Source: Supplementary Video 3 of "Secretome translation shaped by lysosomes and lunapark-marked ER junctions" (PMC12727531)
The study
The authors follow single mRNA molecules in living cultured human U-2 OS cells, together with the endoplasmic reticulum (ER), and test how mRNA movement and position relate to translation.

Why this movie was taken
It is the drug-treated counterpart of a movie of untreated cells. The cells were given puromycin, which stops translation. The ER is yellow (SNAP-tagged Sec61β). The mRNA is a reporter, SiT-EGFP, encoding a Golgi membrane protein fused to EGFP and carrying MS2 loops so that single molecules can be tracked. The dots are not raw fluorescence: they are tracked mRNA positions redrawn as small blurred spots over the ER image. Colour gives the mobility class of each track, from its mean squared displacement at 1 s: magenta above 0.055 µm², green (looks cyan-green) below it. Spinning-disk confocal, single panel; the printed clock runs from 0 to 60 s over 61 frames, about 1 s apart. Scale bar 5 µm.

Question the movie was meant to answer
With translation blocked, how do individual mRNAs move, and where are they relative to the ER?

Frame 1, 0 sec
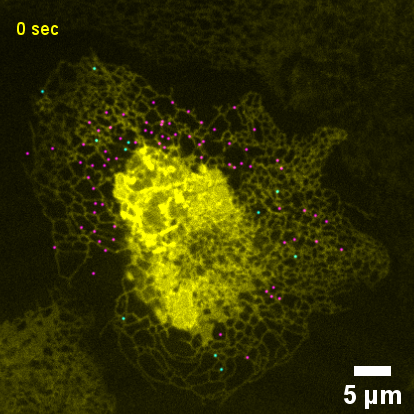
This human U-2 OS cell makes its secretory and membrane proteins at the ER, marked here by Sec61β, a subunit of the translocation channel. The ER spreads from dense membrane around the nucleus into a peripheral web of tubules joined at junctions, which looks intact under the drug. The reporter encodes a Golgi membrane protein. From other work, the signal-anchor of such a protein is recognised by SRP as it emerges from the ribosome, and the ribosome docks on the ER translocon, so the nascent chain tethers the mRNA to the membrane. Puromycin releases nascent chains prematurely and should cut that tether. The experiment asks whether the mRNAs then diffuse freely or stay on the ER by some other means.

Most mRNAs already belong to the mobile class, with only about eleven slow ones among several dozen, as expected if most have lost their anchor. Many mobile molecules sit in the cytosolic gaps between tubules, though in so fine a mesh some overlap with ER is expected by chance. The few slow mRNAs may be held by residual ribosomes, another structure or crowding; one frame cannot tell. Few tracks cover the dense perinuclear ER, which may partly reflect where tracking was possible.

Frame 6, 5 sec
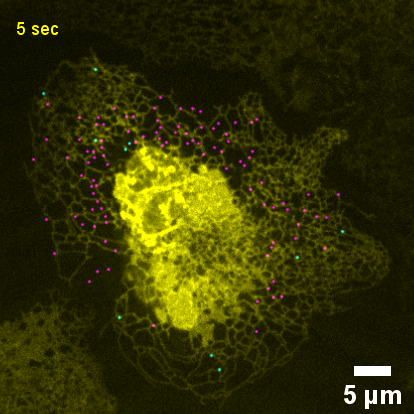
Over these five seconds the reporter mRNAs behave as two populations, as expected if puromycin has cut the nascent-chain tether in most but not all of them. The mobile molecules rearrange between tubules almost completely from second to second, so few can be matched by eye. The mobile class grows from 73 to about 100 within the first two seconds while the slow class stays near eleven; this is probably tracking getting under way at the recording's start, not mRNAs being released. Several mobile molecules wander in cytoplasm with no visible ER, such as the gap beside the lower perinuclear ER, so they need no membrane contact to persist there.

Nine of the eleven slow mRNAs remain, most within about 0.3 µm of where they began. Two tracks end and one starts, perhaps by leaving focus. One slow molecule beside the lower perinuclear ER drifts roughly half a micrometre while nearby tubules remodel. It may be carried by membrane, but proximity alone does not show attachment.

Mobile mRNAs come up to the dense perinuclear ER yet none appears over it, which strengthens the suspicion that tracking was limited there.

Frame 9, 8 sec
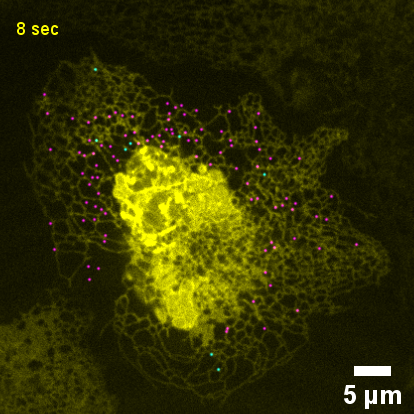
Most reporter mRNAs keep roaming the cytoplasm while a shrinking minority stays put, so blocking translation leaves little lasting restraint on this message. Six of the ten slow molecules are still within about 0.2 µm of where they were three seconds ago. One of these, in the sparse web below the perinuclear ER, goes undetected for a frame and then returns to the same spot, so a missing track need not mean a released mRNA. Four slow tracks end and two begin. The molecule I suggested was being carried by membrane is among those lost, and nearby a tubule link thins or breaks, leaving a rounded loop; whether the two are related cannot be told.

Two persistent slow mRNAs beside the upper perinuclear ER stay about 1 µm apart in what looks like a gap between resolved tubules. Slow movement therefore need not mean ER attachment; crowding or another structure could hold them, although membrane out of focus remains possible.

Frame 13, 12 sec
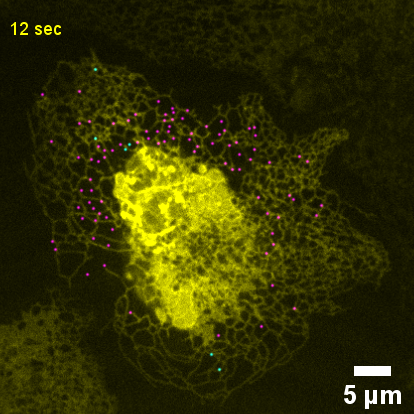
With translation blocked, the message still roams mostly free, but a few copies are really held. Six of the eight slow mRNAs remain within about 0.3 µm of where they were four seconds ago. Even at the class boundary, unconfined diffusion would typically carry them nearly 0.5 µm, so these are probably confined. They include the pair beside the upper perinuclear ER, still in an apparent gap. Two slow tracks end and none begins, but mobility is assigned per track, so this does not show release into the mobile pool.

The ER keeps remodelling despite the drug, as its tubules are shaped by motors and membrane fusion. Near the lower perinuclear ER, a link to the rounded loop becomes clearly continuous; if it is the one I described as thinning, it either rejoined or never broke. A tubule now reaches outward into nearby cytoplasm, having grown or swung into focus. A mobile mRNA lies near its outer end, but one meeting does not show binding.

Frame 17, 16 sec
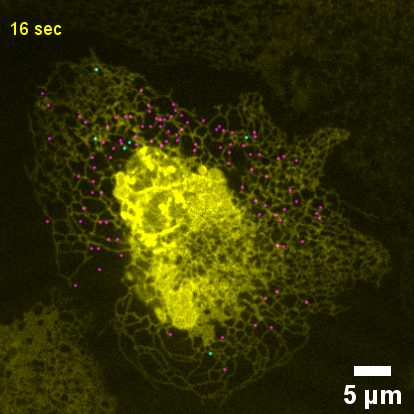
Without translation, most copies of this message keep diffusing while five of the six slow ones stay held, each within about 0.3 µm. One of the pair beside the upper perinuclear ER strays roughly 0.4 µm and comes back, which suggests confinement or a slack tether better than rigid docking. The slow class still turns over: a new track starts near the upper web, and another holds for two seconds at the cell's thin outer edge before ending. So brief a hold is weak evidence, since a diffusing mRNA can by chance move little over two steps. In the sparse lower web, a slow track ends and a mobile one begins almost on the same spot two seconds later; this could be the same held molecule under a new track, a released one or simply a different one.

The outward tubule has shortened by about 2.5 µm, leaving a stub with a swollen tip. That fits retraction under membrane tension, probably after losing its motor or anchor. No mRNA marks the stub, so the earlier encounter shows no lasting attachment.

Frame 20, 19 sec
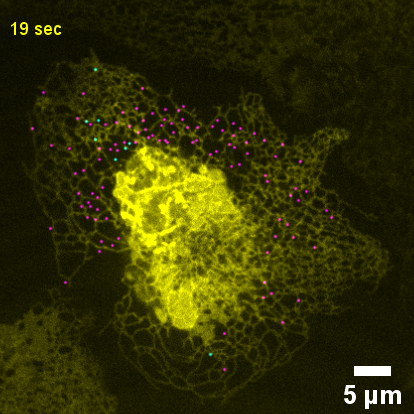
Without translation, most reporter mRNAs keep diffusing, while five of the six slow ones stay within about 0.2 µm of where they were, including the pair beside the upper perinuclear ER. The held molecule in the sparse lower web again drops out for one frame and returns to its spot. One slow track ends and three begin. One newcomer drifts roughly half a micrometre in two seconds beside the upper perinuclear ER, so slow movement need not mean fixed anchorage.

A mobile-class mRNA in the lower web also hardly moves for these three seconds. It is probably the one I raised as a possible release; its staying put weakens that reading and shows that the class describes a whole track, not each moment. A transient hold, perhaps by crowding or a brief contact, could explain the pause.

Beside the lower perinuclear ER, the loop stays joined to the dense membrane while its two upper arms draw together and the stem that joins it lengthens, probably as tension slides the junction away from the dense ER. No tracked mRNA lies there, so this remodelling needs no reporter message nearby.

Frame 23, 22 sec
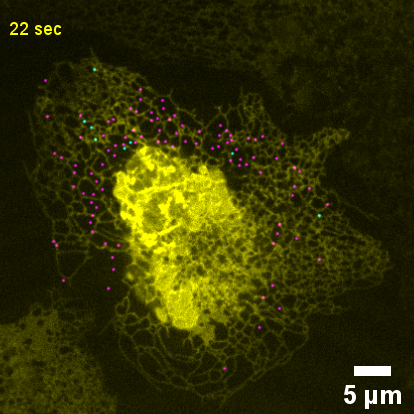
Without translation, most reporter mRNAs still move freely, and several now appear in open cytoplasm beside the lower perinuclear ER, where no tubule is resolved. The slow class keeps its size but changes members. Five of eight, including the pair beside the upper perinuclear ER, stay within about 0.25 µm. Three tracks drop out and three begin. The molecule in the sparse lower web has now been missing for two frames, longer than its earlier lapses, so it may have left focus or moved away.

The newcomers differ. One in the peripheral web across the nucleus from the pair barely moves for two seconds, as if held. One in the upper web drifts about 1 µm over the same time in roughly one direction; membrane motion or chance diffusion could explain it. A mobile-class mRNA in the lower web, probably the paused one I described, remains in place for three more seconds, so some mobile-class copies can also be held for seconds.

The tubule to the loop beside the lower perinuclear ER persists as the loop narrows.

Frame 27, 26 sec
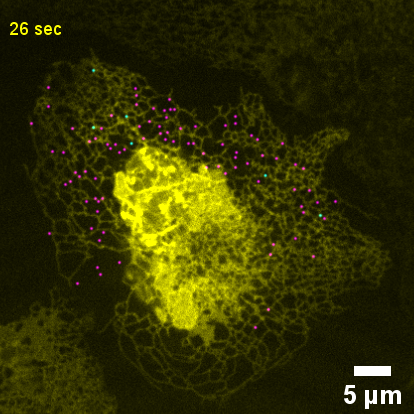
Without translation, the mobile majority keeps diffusing, while four of the eight slow mRNAs stay held, within about 0.3 µm over four seconds. Two newcomers, in the upper web and across the nucleus, barely move for three seconds, so holding recurs at several sites.

One of the pair beside the upper perinuclear ER seems to escape: its track jumps about 0.9 µm in one second, then ends. However, a mobile-class mRNA occupies its old spot at once and stays for two more seconds. The tracker may have exchanged two neighbours, with the held molecule still in place; true release followed by another arrival is less likely. The paused mobile-class mRNA in the sparse lower web is lost after another second.

Beside the lower perinuclear ER, the tubule straightens as the loop's upper arch collapses into it, leaving a smaller ring. That fits membrane tension sliding a junction to shorten the network. No tracked mRNA sits on these tubules.

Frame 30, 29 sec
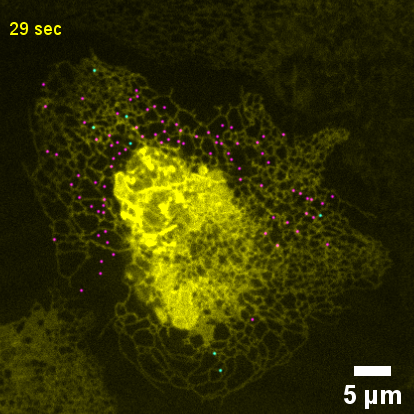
Most copies of this untranslated message still diffuse freely, yet one apparent escape now looks like continued holding. Beside the upper perinuclear ER, the mobile-class mRNA at the vanished partner's spot stays within about 0.2 µm for three more seconds, near its slow companion. That strengthens the idea that the tracker exchanged identities and the held molecule never left.

Five of the six slow mRNAs stay within about 0.2 µm; the sixth, across the nucleus, holds for two more seconds before its track ends. Two slow tracks begin in the sparse lower web; whether either is the molecule lost earlier is unclear. A mobile-class mRNA also overlaps a bright knob at the upper edge of the dense ER for about two seconds, so tracking is not wholly excluded there, though overlap does not prove binding.

The tubule beside the lower perinuclear ER bends and now meets the small ring near its top, probably by junction sliding, again without a tracked mRNA on it.

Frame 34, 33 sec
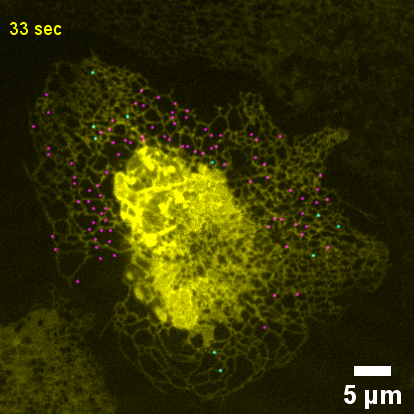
Most copies of this untranslated message keep diffusing. Two mobile mRNAs about 1.5 µm apart in the lower peripheral web separate to about 3 µm in two seconds. Six of the seven slow mRNAs stay within about 0.35 µm over four seconds, including both in the sparse lower web, so residual holding there lasts despite puromycin. Four slow tracks begin, bringing the class to ten, still within its earlier range. One newcomer drifts about 0.4 µm beside a knob of dense ER; contact cannot be established.

Beside the upper perinuclear ER, the pair's remaining slow track ends after 31 s, but a mobile-class mRNA occupies its site for the next two seconds. This again suggests exchanged track identities rather than release. Its partner's site stays occupied until 32 s, then empties; escape and loss of detection both remain possible.

At the lower perinuclear edge, diffuse membrane becomes a compact patch beside an opening, probably as a small sheet reshapes or tilts; the tubule and ring persist. No tracked mRNA lies there.

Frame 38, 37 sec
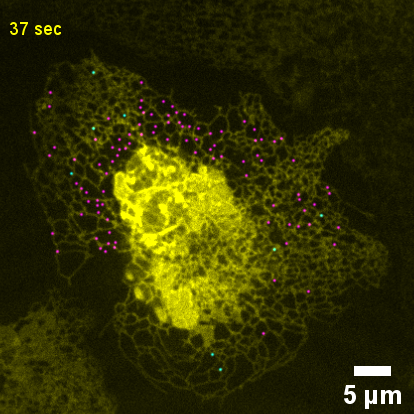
With translation still blocked, most reporter mRNAs keep diffusing, while six of the ten slow ones stay within about 0.45 µm over four seconds, including both in the sparse lower web. Residual holding therefore persists there. Four slow tracks end and two begin; one newcomer, where dense perinuclear ER opens into the web across the nucleus, barely moves for two seconds. It overlaps membrane, but in so tight a mesh that could be chance.

Beside the upper perinuclear ER, the partner's site, empty at 33 s, carries a mobile-class mRNA again in every second from 34 to 37 s, within about 0.4 µm of the same point. Neighbouring cytoplasm is rarely occupied so steadily, so this is probably the held molecule seen again under a mobile label. In the upper web, a slow track ends at 35 s, and after one empty second a mobile-class mRNA is back on its spot. A nearby mobile molecule could have moved about 1 µm to land there, but the site has been occupied for most of the movie so far, so re-detection is likelier.

Beside the lower perinuclear ER, a second thin tubule now joins the compact patch to the junction atop the small ring, through growth and fusion or by moving into focus. No tracked mRNA lies there.

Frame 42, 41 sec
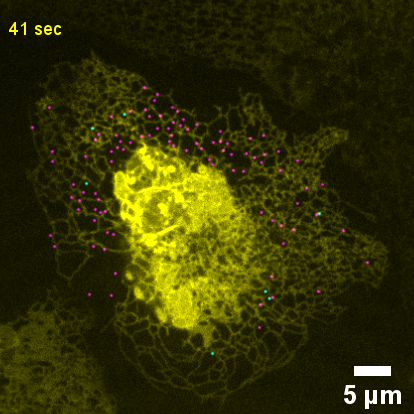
With translation still blocked, most reporter mRNAs keep diffusing, and the held minority again changes members. Four of the eight slow mRNAs stay within about 0.45 µm over four seconds. Of the two long-held ones in the sparse lower web, one is lost within the first second and leaves no mobile-class mRNA at its site, so release or loss of focus both remain possible.

Two slow mRNAs appear about 1 µm apart where dense perinuclear ER opens into the lower web, and each barely moves for two to three seconds. This suggests local holding, though chance overlap with so fine a mesh cannot show ER attachment.

Two mobile-class mRNAs wander by up to about 1 µm per second beside the lower perinuclear ER, where no tubule is resolved, again showing little need for membrane contact. The nearby ring widens downward and meets a neighbouring loop, probably as junctions slide; no tracked mRNA sits on it.

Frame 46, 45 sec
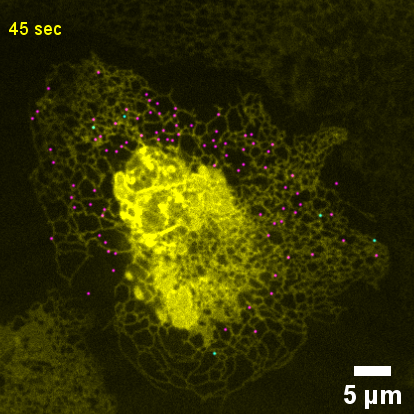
With translation still blocked, most copies keep diffusing while the slow class shrinks to five. Four of the seven slow mRNAs stay within about 0.3 µm over four seconds, including the survivor in the sparse lower web, so some holding still persists. The two where dense perinuclear ER opens into the lower web are lost one after the other, leaving their sites empty. A mobile-class mRNA appears within about 1.5 µm, so release is possible but unproven. A third slow track ends beside the upper perinuclear ER, also without replacement.

In the web across the nucleus, a mobile-class mRNA barely moves for a second, shifts about 1.3 µm, then stays put for two more seconds. If it is one molecule, free diffusion is probably interrupted by brief holds.

Beside the lower perinuclear ER, a thin tubule lengthens over three successive seconds until it arches outward over about 2 µm into cytoplasm, so growth is likelier than a move into focus; no tracked mRNA sits on it. The two tubules that ran to the small ring now meet at the edge of the compact patch, leaving a single link to the ring, probably as their junction slid toward the patch.

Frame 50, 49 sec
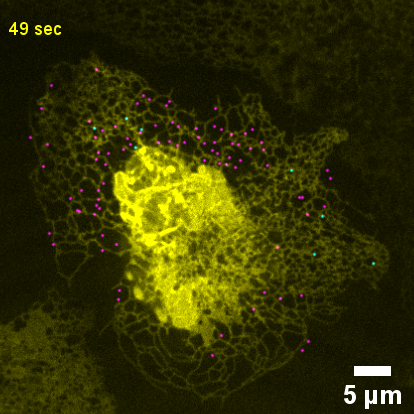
With translation still blocked, most copies keep diffusing, but the slow class recovers from five to eight, so its earlier shrinkage was turnover rather than a steady loss of held molecules. Three of the five remain within about 0.4 µm, two tracks end and five begin. Of the newcomers, three across the nucleus barely move for two seconds, one of them at the cell's outer edge, suggesting local holding. Another drifts about 0.6 µm over three seconds toward the dense ER's upper knob, so it is not rigidly fixed.

The survivor in the sparse lower web ends after 46 s; its site empties for a second, then a mobile-class mRNA stays there for at least a second. Either the same molecule reappeared or another arrived.

Beside the lower perinuclear ER, the arching tubule now points outward with an apparently free end, probably swung or partly retracted. Two mobile mRNAs lie in the cytoplasm beneath it, off any resolved membrane.

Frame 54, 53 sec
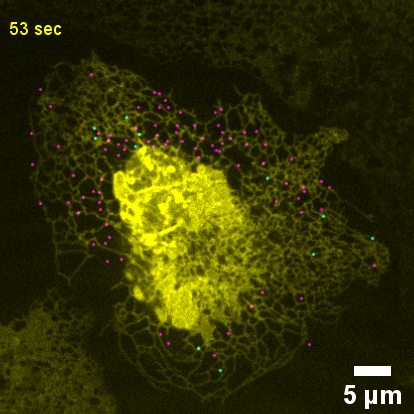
With translation still blocked, most copies keep diffusing, while the slow class rises from eight to eleven, the size it had at the start. A changing pool of held mRNAs therefore remains under puromycin. Five of the eight stay within about 0.3 µm over four seconds, although one across the nucleus drops out at 52 s and returns to its spot. A sixth, above the dense ER's upper knob, hops about 0.7 µm in one second and then settles again, probably through a slack tether or exchange between nearby confining spots.

Two slow tracks end and five begin. In the upper web, one begins where a mobile-class mRNA sat until two seconds earlier; that spot has been occupied in almost every second since 37 s, so one held molecule given a new track is likelier than a second visitor. In the sparse lower web, a mobile-class mRNA has likewise stayed within about 0.6 µm of the survivor's old spot since 48 s. Some mobile-class copies are thus held too, and the slow class undercounts holding. Two other newcomers in the sparse lower web barely move in their first second, too briefly to prove holding.

Beside the lower perinuclear ER, the free-ended tubule persists, but both mRNAs beneath it are gone, so their proximity was not lasting attachment.

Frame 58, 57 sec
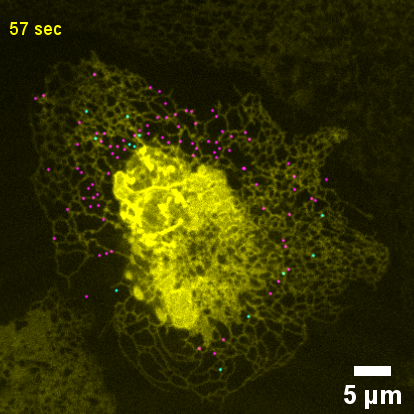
With translation still blocked, most reporter mRNAs keep diffusing, while the slow class stays about the same size, at twelve against eleven, through further exchange. Seven of the eleven stay within about 0.25 µm for four seconds. One is a newcomer in the sparse lower web that I thought too brief to judge; it shifts only about 0.1 µm, so it is probably confined.

Four slow tracks end and five begin. The other lower-web newcomer is lost after 54 s, its site is empty at 55 s, and a mobile-class mRNA then sits there for at least a second. The same molecule reappearing under a new track, or a second visitor, fits equally well.

Beside the lower perinuclear ER, a new slow mRNA holds for one second in cytoplasm, roughly 0.7 µm from the persisting free-ended tubule. Although brief, this again suggests that slow movement need not mean ER attachment, unless membrane there is out of focus.

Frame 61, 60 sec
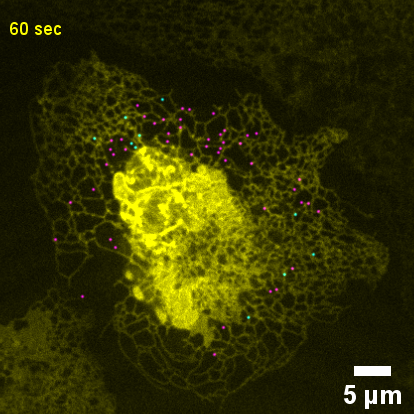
With translation still blocked, the held minority outlasts the minute: eight of twelve slow mRNAs stay within about 0.3 µm for three seconds, including a cluster of three at the upper perinuclear ER. Four slow tracks end and two begin. Both newcomers, in the upper web and across the nucleus, barely move for two seconds, which hints at new holding but is too short to exclude chance.

The mobile class falls by nearly half while the slow class gains no comparable number. This is probably tracking truncated at the recording's end, not mRNA decay or capture, since the class also started low and filled within two seconds.

The slow mRNA near the free-ended tubule vanishes after 58 s, so its hold was brief; the tubule itself recoils by roughly half a micrometre and curls, consistent with slight retraction. Overall, the mobile majority fits loss of nascent-chain tethering. In the paper's companion movie of an untreated cell, about 95% of tracked copies of this reporter are slow, against about 8% here. Residual ribosomes, crowding or ribosome-independent binding, known for some ER mRNAs (PMC3362647), could hold the rest.

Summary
U-2 OS cells make Golgi membrane proteins at the ER. From other work, SRP recognises the emerging signal anchor and delivers the ribosome to the membrane (PMC10155758), which ties the mRNA there. Puromycin releases the nascent chain and should cut that tie. The movie starts with the drug already present, so it shows the resulting state, not the release itself.

About nine in ten tracked mRNAs are mobile throughout. They rearrange from second to second and often cross cytoplasm where no tubule is resolved. A slow class persists: eleven at 0 s, six at 16 s, five at 45 s, twelve at 57 s and ten at 60 s. Much of its turnover is broken tracking. Several mRNAs stay within about 0.7 µm of one spot for 20 to 40 s, such as one near the cell's upper edge from 0 to 38 s and one across the nucleus from 20 to 59 s.

Meanwhile, the ER network stays connected and dynamic. Beside the lower perinuclear ER a tubule retracts by 16 s, a loop shrinks to a ring by 26 s, and a new tubule grows out by 45 s.

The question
With translation blocked, most reporter mRNAs move rapidly through the cytoplasm among and between ER tubules, while a minority is confined. In the paper's untreated companion movie, about 95% of tracked copies are slow, against about 8% here. That contrast, in one cell each, fits loss of nascent-chain tethering. The low mobile counts at 0 s and 60 s are probably truncated tracking.

Relative to the peripheral ER, mobile mRNAs show no preference for tubules: about 19% lie on the brightest quarter of the local ER image, slightly under the 25% expected by chance. The slow ones here reach about 37%, and slow mRNAs in the untreated cell about 59%. The drug-treated mRNAs have thus largely lost their alignment with the ER. The dense perinuclear ER carries no tracked mRNA over its interior, so nothing can be said about it.

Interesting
1. Holding outlasts the labels. At any time about six to nine mRNA sites stay occupied within 0.4 µm for ten seconds, far more than chance predicts, yet only about half carry the slow label. The sites beside the upper perinuclear ER and in the upper web are occupied for most of the minute, and one in the sparse lower web for long stretches from 0 s to the end. I am confident of the holding; whether each site keeps one molecule or several is unsure. Brighter, sparser mRNA labels would distinguish these.

2. Held sites are mixed: some lie on tubules, others in gaps, including one of the pair beside the upper perinuclear ER. Ribosome-independent ER binding is known for some mRNAs (PMC3362647), but holding in a gap suggests another structure, crowding or membrane out of focus. Confidence is moderate; ribosome and cytoskeleton markers and a non-ER control mRNA would test this.

3. Diffuse membrane beside the lower perinuclear ER becomes a compact patch abruptly at 32–34 s, nearly doubling in brightness, and remains at 60 s. Overall sharpness does not change, so a general focus shift is unlikely; a small sheet may have reshaped or tilted. Confidence is low; fast volumetric imaging with sheet and tubule markers would decide.

